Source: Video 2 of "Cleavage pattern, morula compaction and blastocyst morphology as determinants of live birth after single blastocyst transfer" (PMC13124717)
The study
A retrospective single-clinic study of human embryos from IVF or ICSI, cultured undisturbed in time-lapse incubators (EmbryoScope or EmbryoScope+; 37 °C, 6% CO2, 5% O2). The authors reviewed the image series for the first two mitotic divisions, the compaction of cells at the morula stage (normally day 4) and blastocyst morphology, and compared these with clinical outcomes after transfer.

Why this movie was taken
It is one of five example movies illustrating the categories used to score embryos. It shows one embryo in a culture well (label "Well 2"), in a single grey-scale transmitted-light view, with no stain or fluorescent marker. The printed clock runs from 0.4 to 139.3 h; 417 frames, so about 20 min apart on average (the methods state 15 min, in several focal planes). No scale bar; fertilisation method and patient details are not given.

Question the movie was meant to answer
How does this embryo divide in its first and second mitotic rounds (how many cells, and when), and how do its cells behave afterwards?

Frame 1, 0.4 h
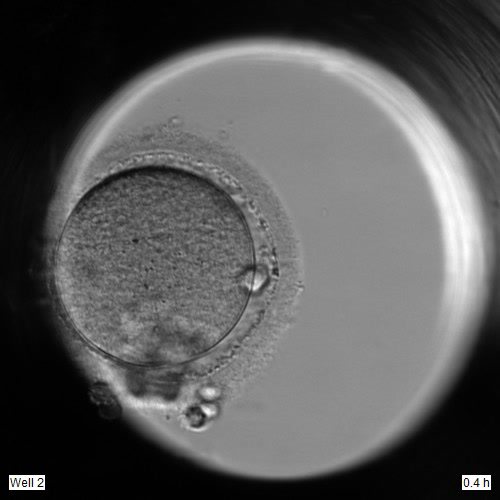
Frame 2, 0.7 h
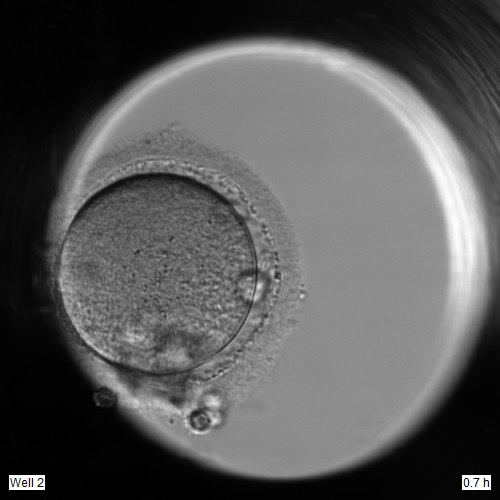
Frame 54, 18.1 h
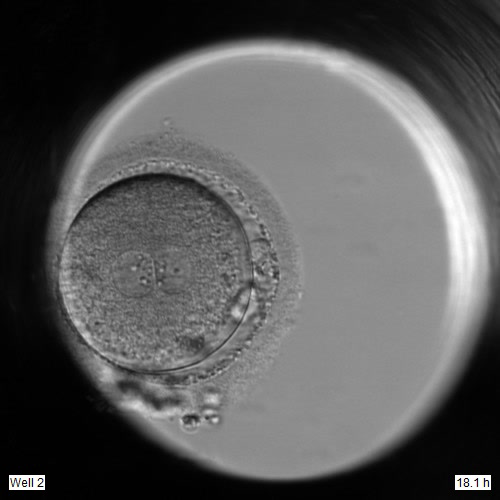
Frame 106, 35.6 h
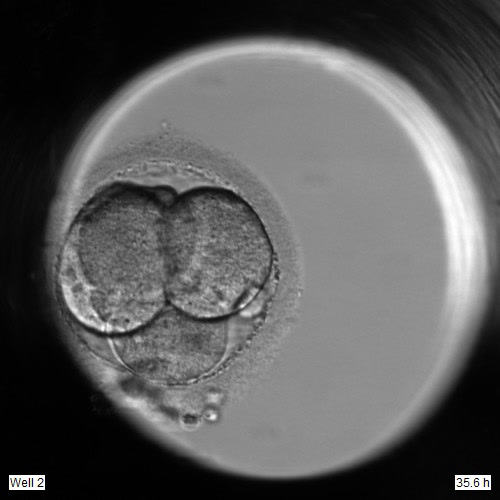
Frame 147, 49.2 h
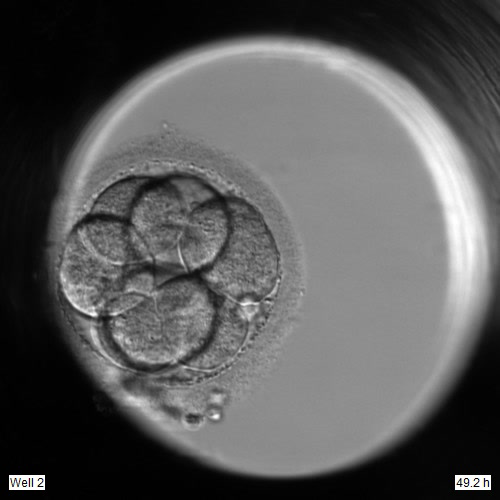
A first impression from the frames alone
Only one sister cell becomes lobed after first cleavage, then turns smooth again. Seen: a single furrow gives two cells at about 20.5 h. The lower cell then shows two or three lobes from about 20.8 to 22.2 h and is smooth by 22.8 h, while its sister stays smooth. At 24-28 h the lower cell still looks more coarsely mottled than its sister. Known: brief cortical ruffling after first cleavage is common in human embryos. Inference: a strictly one-sided episode suggests an unequal cortical or spindle legacy, such as uneven actomyosin or midzone material. It could also be an abortive extra division that re-fused. The background scoring would treat these as different outcomes, and the notes do not discuss the sister asymmetry.

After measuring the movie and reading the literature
Both new sister cells buckle briefly, one more
In this one human embryo both cells appear to buckle for about two hours after the first division, one clearly more than the other, then smooth out and divide into four cells, which fits a post-division movement already described as common.

The tests that would settle this (all focal planes, nuclear counts, a cortex or spindle marker) cannot be run on this file. A nuclear count was tried and failed. What follows rests on one embryo in one plane.

The event is real. One furrow splits the zygote at frame 61 into two smooth cells. Over the next five frames the lower cell indents, folds and shows two, then three, lobes. At frame 67 a notch is left, and by 68-69 the outline is smooth. The episode lasts about two hours.

The claim that only one sister does this does not hold. The upper cell becomes knobbly along its inner edge at 62 and carries a lobe or fold on its left at 63-66; a line 33-42 pixels inside its edge is present in those four frames and gone from 67. So 2 of 2 sisters deform, the lower one more: before the cells overlap, frame-to-frame change averages 14.4 in the lower and 11.4 in the upper. Part of the upper fold could be projection.

The lower cell's later mottling is measurable (7.4-8.7 against 5.2-5.8). It is nearly equal just after smoothing and grows over two hours, which speaks against a scar of lobing. It falls at frame 88 but returns at 89, so I cannot call it only an effect of view.

No extra cell persists. The pair rests, divides about ten hours later and has four cells by frame 106. One more lobe appears after that division and is reabsorbed, probably in a daughter of the quieter sister (lineage inferred across 20 minutes). This weakens, without disproving, a legacy held by one cell. Re-fusion of an extra division stays near 12%.

None of three independent embryos repeats the same reversible episode. Video3 shows one sister folding and then dividing, Video5 a notched cell that later rounds up, Video1 fine ruffling (by eye). Video4 is no repeat: all 417 frames equal Video2. The supplement captions S2 as a two-to-five-cell division and S4 as full compaction. This embryo fits S4, so the S2 caption is not a safe guide to it.

I found no account of this lobing in the passages, both figures or the supplement. The kind of event is known: movement after first cleavage was classed in 966 human embryos as bouncing, wobbling or twist-and-crumble, averaging 3.8 h, and similar shape cycles are described in mouse and some human embryos. What remains is unequal extent between sisters, seen in one embryo. I treat the finding as ordinary.

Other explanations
1) Extra division, abortive or completed, with re-fusion: about 12%. For: sharp contours at 65-66; in Video3 a similarly timed deformation ends in a lasting extra cell. Against: lobes begin 20-40 min after the furrow, lobe number and shape change frame to frame, the lower cell later divides on time. Not testable: nuclear number.
2) Overlap or rotation only: about 8%. For: both occur, and the upper cell's fold could be partly projection. Against: the lower cell's outer outline is notched at 64-67 and heals in place at 67-69.
3) One-sided spindle, midzone or actomyosin legacy: about 5%. For: the lower cell deforms more. Against: the sister also folds, and a lobe returns after the next mitosis, probably in the other lineage. No marker exists, so it is untested rather than disproved.
4) Mottling as a scar of lobing: weakened, because it is near equal at frame 68 and grows later; in Video3 the sister that did not break up also looks mottled (by eye). Not excluded.

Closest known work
Nearest: PMC6521525 (opened): blastomere movement after first division in 966 human embryos: bouncing 56.2%, wobbling 20.1% (waving or distortion with continuous shape change), twist-and-crumble 23.7%; mean 3.84 h, range 0.16-25.5 h. Same: stage, time-lapse method, reversible distortion; about 2 h here is in range. Differs: classed per embryo; I saw no per-sister score in what I read. Left as new: only the unequal extent between sisters, in one embryo.
PMC8713988 (opened, passages): rounder-distorted-rounder cycles and turning in mouse, sporadically in abnormal human zygotes and two-cell stages. Differs: species, no focus on unequal sisters.
PMC9356443 (opened, passages): reverse cleavage, re-fusion of two separate cells; separation is not shown here.
PMC11151110 (not opened; search abstract only): human two-cell sisters differ in size and division order; no lobing mentioned there.

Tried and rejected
Nuclear count at frames 71-90 with local contrast: inconclusive. ROI frame difference as a test of sidedness: favours the lower cell at 61-63, confounded by overlap after that. Diagonal profile across the lower cell: clefts at 63-67, but similar peaks from texture after smoothing, so not discriminating. Mottling as purely view-dependent: not kept, since the fall at frame 88 is reversed at 89. Video4 as a repeat: rejected, identical file. The DUC2-5 caption as a link between the lobed cell and a three-way division: rejected, because four cells are seen by frame 106.

